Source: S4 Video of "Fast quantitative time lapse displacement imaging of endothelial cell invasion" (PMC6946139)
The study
The authors combine light-sheet microscopy (SPIM) with image registration to measure how human umbilical vein endothelial cells (HUVECs), sprouting from a dense cell layer into a 1.5 mg/ml collagen gel, deform that gel.

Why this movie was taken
It maps displacements close to several sprouts imaged together. It is a 3D rendering, not raw fluorescence. Grey-white surface: cell layer and sprouts segmented from LifeAct-GFP (F-actin). Arrows: gel displacement computed from red fluorescent beads, only within about 5 µm of the sprouts, downsampled. Arrow colour gives magnitude (bar 0-5, presumably µm; below 0.2 µm hidden); arrow size is uniform. Displacements are absolute: each time point is compared with a fixed reference, the gel at the end of the recording, so the field is zero there by definition. To obtain this reference, the actin inhibitor cytochalasin D (4 µM) was added at about 135 min (02:15). One frame per minute, clock 00:00 to 04:14 (h:min). Volume about 190 x 190 x 170 µm.

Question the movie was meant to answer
How are the size and direction of matrix displacements distributed around neighbouring sprouts, and how do they and the sprout shapes behave over time?

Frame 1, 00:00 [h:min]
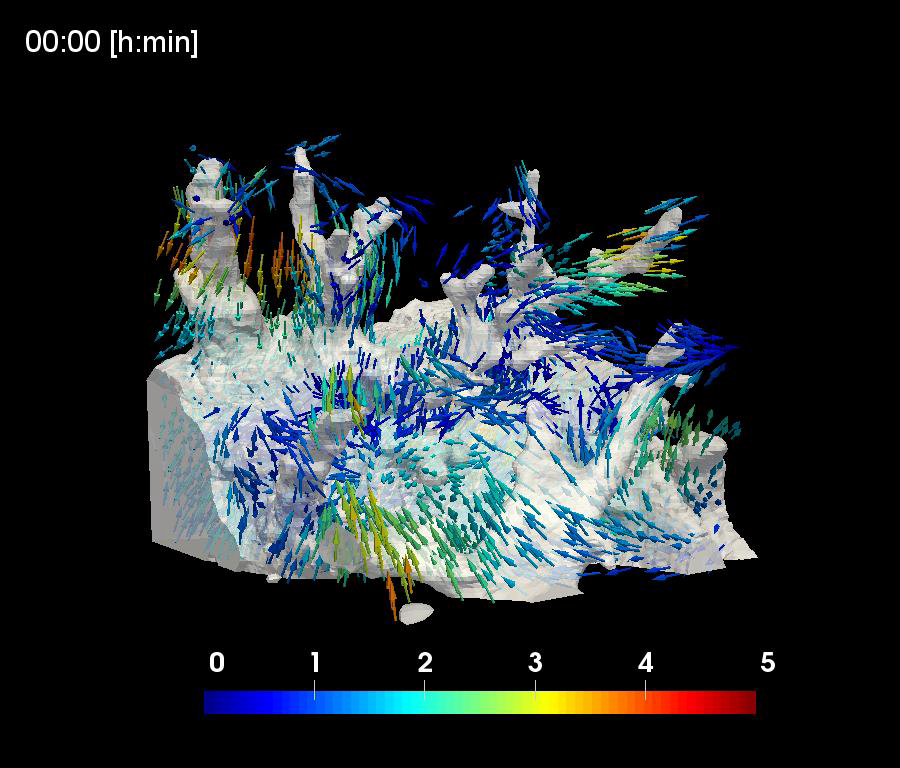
Endothelial cells are invading collagen as multicellular sprouts and already hold the gel under strain before any drug is added. The HUVEC layer forms the base, and several sprouts of different length and thickness rise from it, some forked. In other work, a leading tip cell extends actin-rich protrusions, grips collagen through integrins and pulls by actomyosin contraction, while follower cells stay attached through VE-cadherin junctions. Collagen fibres carry that pull well beyond the cell, so neighbouring sprouts may strain the same matrix.

Here the gel between the two tall neighbouring sprouts is displaced about 3 to 4 µm toward the cell layer, while displacements at their tips are nearer 1 µm. This fits inward pulling along the shafts, probably summed between neighbours and with the layer's own contraction. The pattern is not uniform: around the slanting sprout on the far side, gel is shifted 2 to 3.5 µm outward, roughly toward its tip, which could be pushing or traction from cells elsewhere. Patches of the layer itself also show strong displacement.

Cytochalasin D will later disrupt F-actin and test how much of this strain depends on it. Because the end state is the reference, these arrows combine recoverable strain with any lasting remodelling up to then.

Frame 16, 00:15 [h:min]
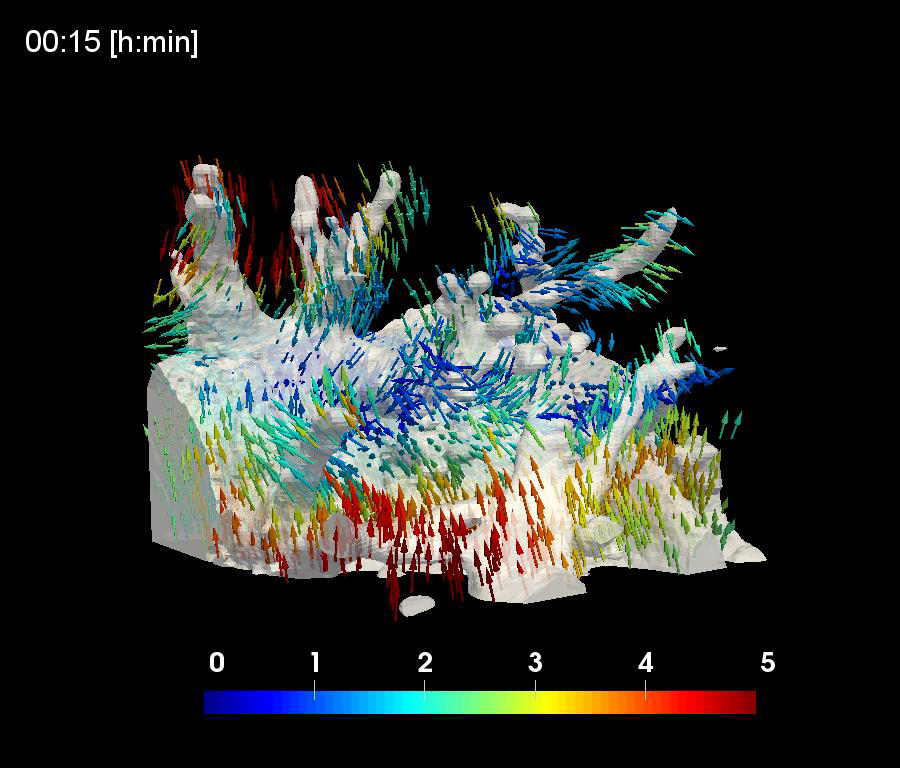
The sprouts and cell layer tighten their hold on the gel over the first 14 minutes, well before cytochalasin D. Displacement between the two tall neighbours climbs from 3-4 µm to nearly 5 µm by 00:12, and along the layer's near edge from about 1-3 to 3-4 µm by 00:14, pointing the opposite way. Matrix is therefore drawn inward from both sides. Thin protrusions withdraw meanwhile: the slender tip between the tall sprouts shortens, and the far upright sprout has lost its fine tip by 00:12. Retraction alongside inward pull suggests rising actomyosin contraction, perhaps through RhoA/ROCK, though its trigger is unknown.

Between 00:14 and 00:15 displacement then steps up within a single minute, to 4-5 µm along the near edge and near 5 µm up to the tall pair's tips. All sprouts change outline at once, about three times more than in an ordinary minute. So abrupt and shared a step is hard to attribute to contraction alone; a disturbance of the gel or a break in recording is as likely. Around the slanting sprout, gel still points outward at 2-3.5 µm at 00:14 and turns toward the layer at 1-2.5 µm only in this step, so the turn says little about its tip.

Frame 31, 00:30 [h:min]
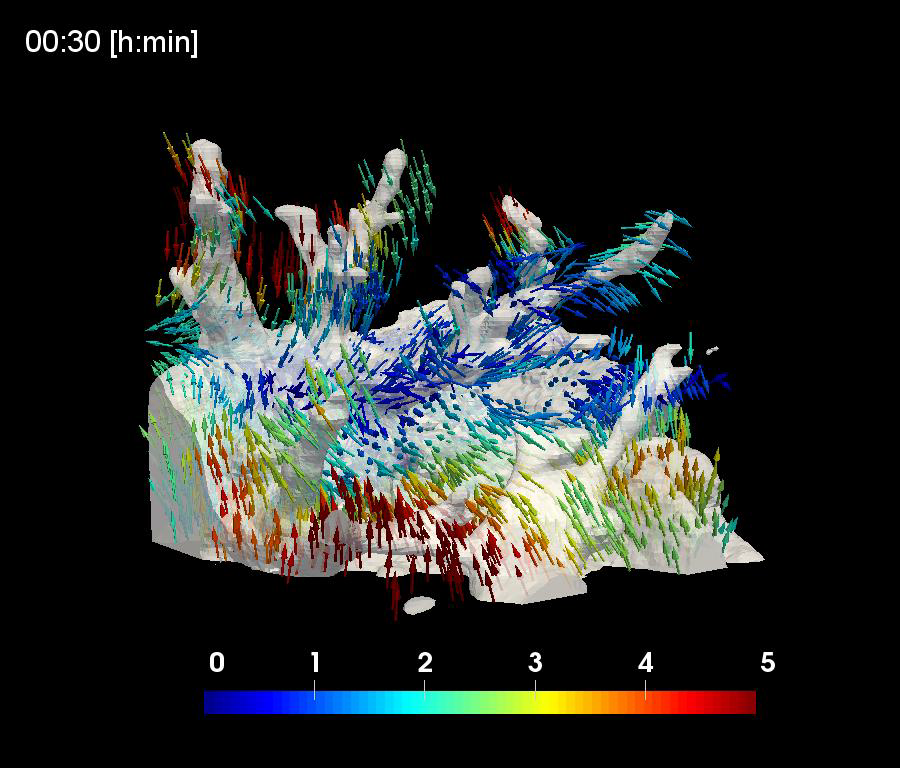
The sprouts now hold the gel under sustained tension while their tips remodel independently. Around the tall pair and along the layer's near edge, displacement stays near 5 µm. This persistence rules out a one-frame registration glitch at 00:15, but not a lasting shift or shrinkage of the gel in that minute. A band across the middle of the layer moves mostly less than about 1 µm, as expected where opposing pulls nearly balance.

The tall sprout nearest the layer's edge and the long arm of the forked group slowly lengthen, even as nearby matrix remains displaced toward the layer. The slender sprout between them shortens quickly by 00:18, holds, then spreads its blunt tip sideways toward the tall neighbour by 00:28. Contraction therefore does not stop protrusion; local Rac- or Cdc42-driven actin assembly probably extends tips while actomyosin pulls farther back.

At the far upright sprout, tip displacement rises from about 3 to 4-5 µm toward the layer, while the adjacent slanting sprout stays near 1-2 µm, favouring local differences in traction or gel anchorage over uniform shrinkage alone.

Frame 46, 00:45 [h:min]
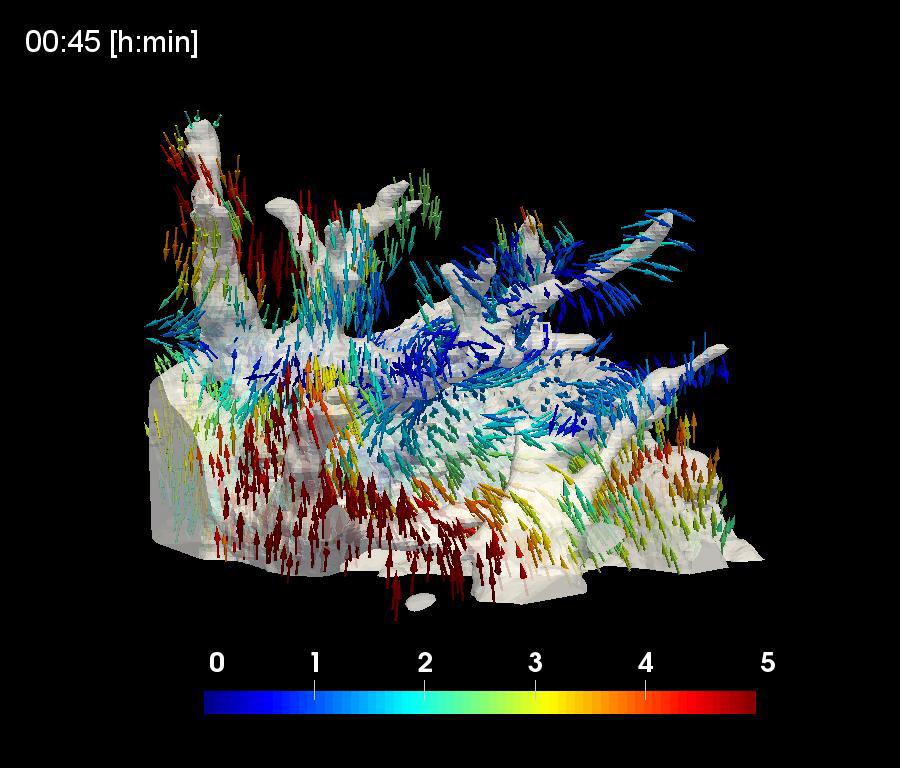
The layer's tension is spreading while individual tips advance or let go. Along the near edge below the tall sprout, matrix shifted about 3-4 µm at 00:30 now moves 4-5 µm toward the layer, with the band reaching the short near-side sprout. Most of the rise comes between 00:32 and 00:38, over several frames and in one region, probably because contraction recruits adjoining cells or stress passes through collagen fibres. Beside the base of the tall sprout a small gap starts to open in the layer's F-actin, flickering from about 00:40, perhaps where tension pulls neighbouring cells apart or actin thins below segmentation.

The tall sprout lengthens, mainly after 00:42, despite strong displacement along its upper shaft. The forked group's long arm shortens after 00:35 as its side branch grows, suggesting actin assembly shifts between competing protrusions. The far upright sprout withdraws, and tip displacement falls from 4-5 to about 3-4 µm, consistent with weakening adhesion, although arrows now sample gel nearer its base.

The near sprout at the opposite end extends a slender tip through matrix displaced mostly under 1 µm, so protrusion need not bring large local displacement. A fragment earlier lay just beyond this tip, so part of that gain may be a thin process becoming thick enough to segment.

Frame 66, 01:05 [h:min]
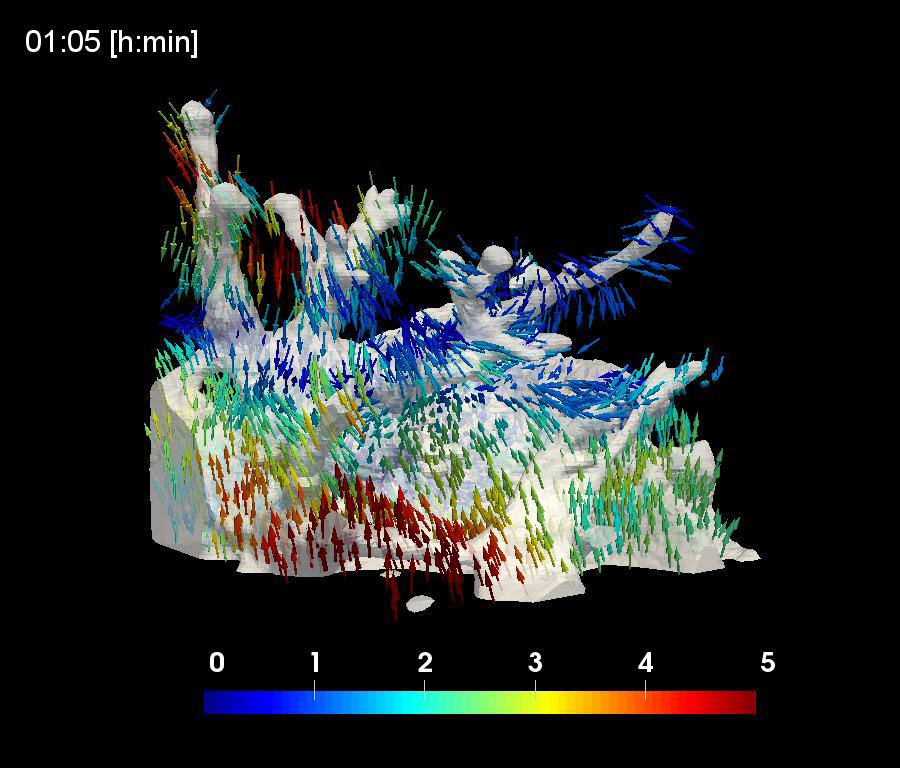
The endothelial layer and several sprouts partly release the gel, well before cytochalasin D, so the spread of tension described at 00:45 was transient. Around the short near-side sprout, displacement drops from 4-5 to about 3-4 µm by 00:48, then to roughly 2-3 µm. The layer's opposite end follows, from about 3.5 to 2.3 µm between 00:53 and 00:59, while the tall sprout declines more gradually. Matrix between the tall pair and the lowest near edge still moves about 4-5 µm, so the release is regional, probably through adhesion turnover or reduced actomyosin pull. The gap beside the tall sprout's base widens steadily to very roughly 10 µm across, so the layer keeps retracting there although nearby pull has eased.

The far upright sprout collapses to a stub between 00:48 and 00:52 as nearby displacement falls from over 4 to about 2 µm, supporting the loss of grip suspected earlier. The tall sprout instead lengthens and rounds out a side bulge from about 00:55, perhaps a new branch.

The near sprout at the opposite end loses its slender tip after 00:52, while surrounding matrix shifts up to 1-2 µm toward the layer, suggesting retraction under tension. The forked group's arm also blunts after 01:02.

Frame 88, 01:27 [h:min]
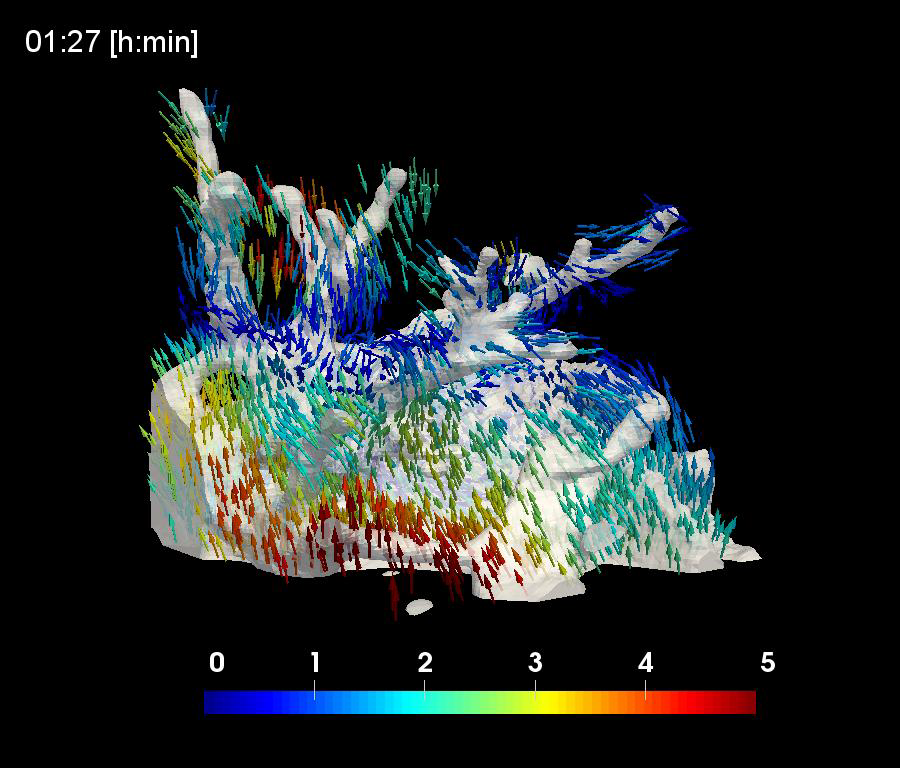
The sprouts keep easing their hold overall, still before the drug, but the layer's opposite end first gives a brief extra pull. From about 01:05 its displacement rises from 2-2.5 to 3-4 µm by 01:08, while gel at the tip of the near sprout there moves about 2-2.5 µm toward the layer; by 01:14 both have relaxed. The sprout then retracts, mostly by 01:16, into a blunt club, so a short contraction probably preceded its loss of grip. The rise and fall span several frames in one region, as expected of a local contraction rather than drift.

Around the tall sprout's upper shaft, displacement declines from about 4-4.5 to 2-3.5 µm, and strong arrows between the tall pair become sparser. Yet the layer beneath rises from about 2-2.5 to 3 µm, so tension is probably being redistributed, though a slight registration tilt could contribute.

The tall sprout's tip tapers and extends slightly, and the forked group's blunted arm narrows and regrows after 01:12. By 01:27 the slanting sprout has grown a side branch from a bump visible by 01:23, with nearby displacement only about 0.5-1.5 µm. Local actin assembly probably drives these extensions, which again need little net matrix pull.

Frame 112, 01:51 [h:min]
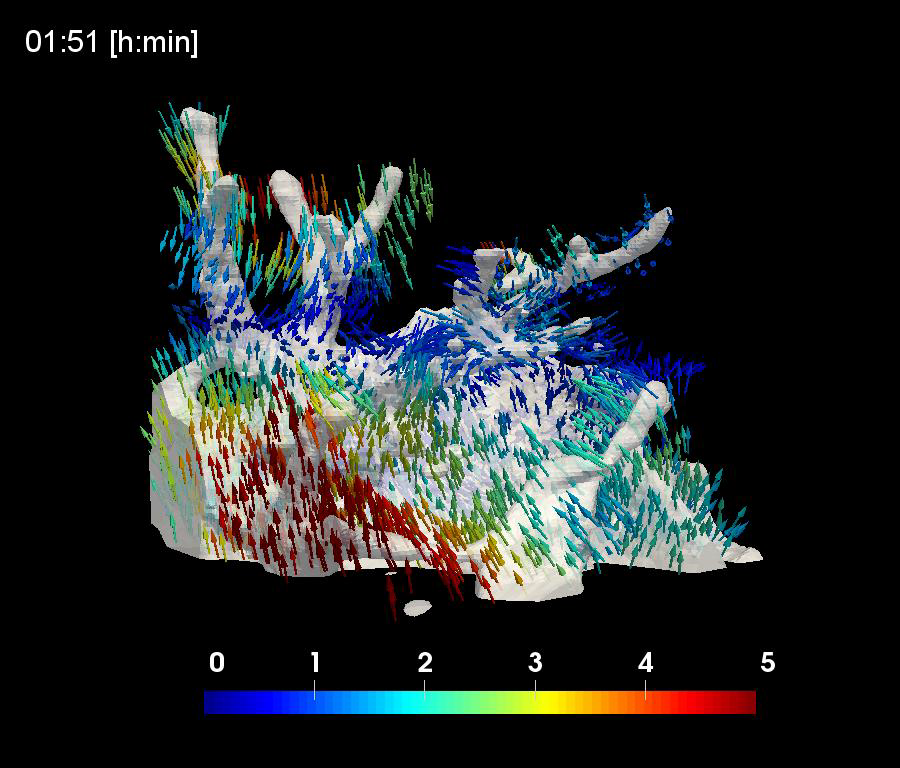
The endothelial layer tightens its hold on the gel again, still before cytochalasin D, so the earlier easing was temporary. Displacement around the short near-side sprout and the adjoining layer rises from about 2-4 µm to nearly 5 µm, starting near 01:36 and fastest after 01:43, while the layer's centre and the upper tall sprouts change far less. Such regional recovery suggests renewed actomyosin contraction or re-engaged adhesions; a local registration fault is less likely because the rise spans several frames.

A short separate process between the far upright stub and the slanting sprout pulls harder, its few tip displacements climbing from about 3 to 4-5 µm. The stub beside it broadens, yet gel at the stub itself stays mostly under 1.5 µm, so strong grip is confined to one small protrusion. At the opposite end, the near sprout's club slims into a rod as gel on its inner flank moves about 2-2.5 µm toward the layer, up from 1-1.5 µm.

Protrusions do not follow one pattern: the tall sprout's tip retracts from about 01:28 to 01:36, then partly regrows blunter, and a process at the slanting sprout's base thins and withdraws. Local actin turnover probably sets each tip's fate.

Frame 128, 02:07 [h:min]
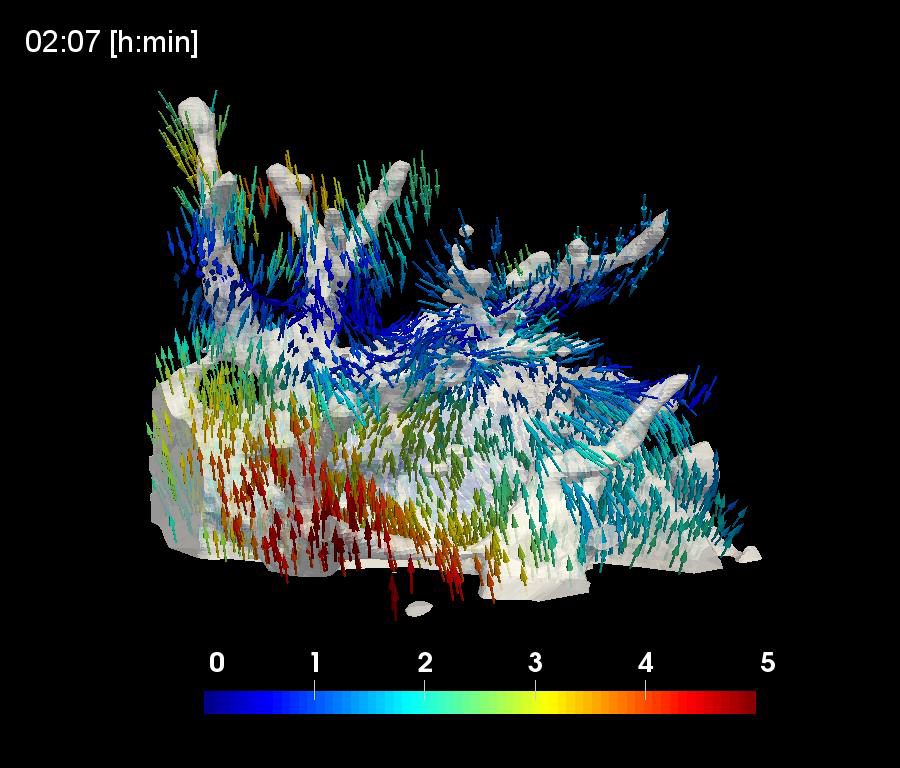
The endothelial layer loosens again, still before cytochalasin D, so the renewed tightening lasted only until about 01:56. From 01:59, displacement along the near edge slips from nearly 5 to about 3.5-5 µm, and between the tall pair from 4-5 to 3-4 µm. The gradual decline resembles the earlier easing, probably from reduced myosin pull or adhesion turnover.

The far sprouts behave differently. Gel around their shared base is drawn in from several sides, rising from mostly under 1 to about 1-2 µm by 02:02, as if cells there form a local contractile centre. The short process beside the stub peaks near 5 µm at 01:56-01:59, then falls to about 2.5-3 µm, so its strong grip was brief. The stub itself, in gel displaced only about 1-1.5 µm, splits and regrows a slender process. The fragment beyond it at 02:07 may be the same process, too thin to segment continuously.

The near sprout at the opposite end lengthens as inner-flank displacement falls to about 1-1.5 µm, again separating extension from strong pull.

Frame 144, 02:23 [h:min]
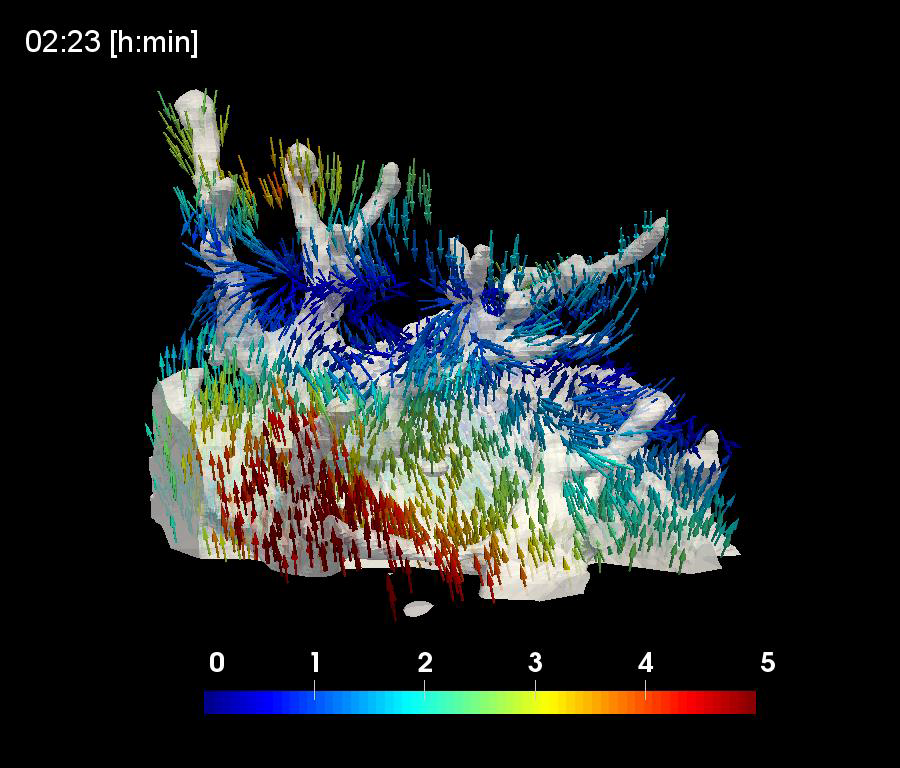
The gel stays strongly displaced, so the first 8 minutes after cytochalasin D bring no collapse of tension. Displacement even rises, but almost entirely in one minute, between 02:14 and 02:15, when the drug goes in; it then stays nearly level to 02:23. Along the near edge it climbs from about 3.5-5 to 4.5-5 µm, and toward the opposite end from about 1.5-2 to 2-2.5 µm. Every sprout outline changes in the same minute, by nearly four times an ordinary minute's amount, and the far part of the layer sinks slightly. A mechanical or thermal disturbance, or a pause in recording while liquid was added, therefore explains the step better than fresh contraction. A similar step occurred at 00:15. Around the forked group's shaft, gel now converges from both sides at about 0.5-1 µm. The drug probably still has to diffuse through collagen and enter the cells.

Tips remodel mostly before or within the step: the slender sprout's split tip becomes one rounded knob, and the far stub's outlying fragment first rejoins a tapered process at 02:14, which is replaced by a short two-pronged stub at 02:15. The near sprout at the opposite end shortens and thickens. These changes resemble earlier retractions, so they do not yet show actin loss.

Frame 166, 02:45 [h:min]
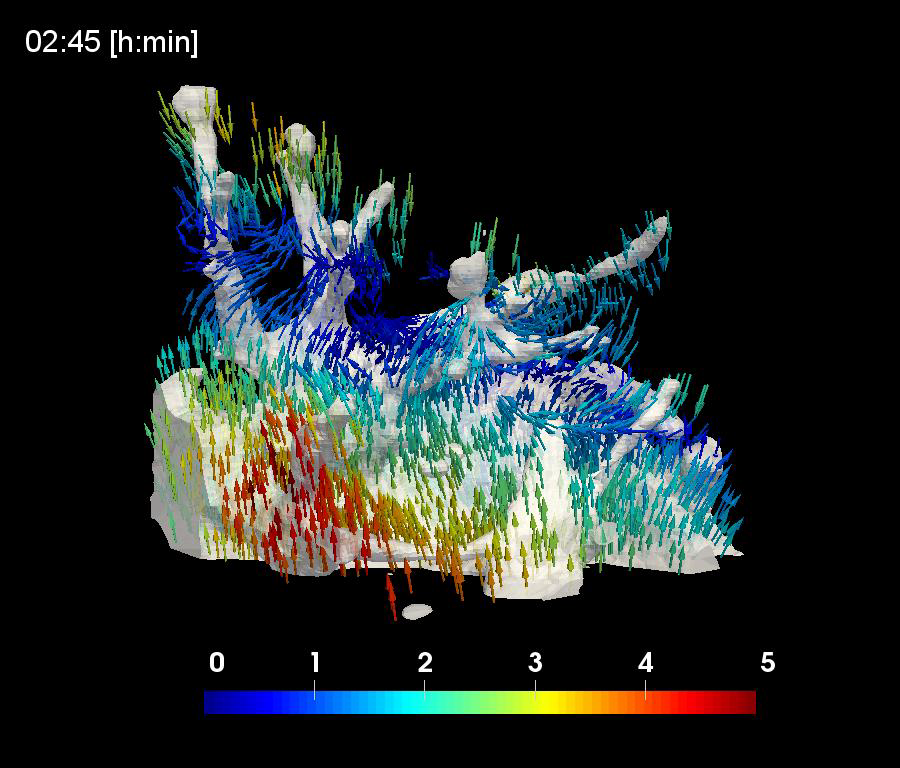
The endothelial layer starts to give up its grip on the gel, about 15 to 20 minutes after cytochalasin D, though most of the tension remains. Displacement along the near edge holds at 4.5-5 µm until about 02:30, then eases to roughly 3.5-4.5 µm; at the layer's opposite end it falls slightly, to about 2 µm. The delay fits drug diffusion followed by capping of actin barbed ends, but earlier spontaneous relaxations were as large, so this decline alone does not prove a drug effect.

Sprout shape adds support. The far stub's two fine prongs merge into a flat-topped block by 02:34, leave only a small fragment on a thin neck, and become a round knob by 02:45. A ball also appears at the fork of the forked group, whose arm shortens late. In other cells, cytochalasin D collapses F-actin into clumps, which could explain this blunting.

Gel around the far stub's base still converges at about 1-2 µm, and tips of the tall pair keep about 2.5-3.5 µm, so release is uneven.

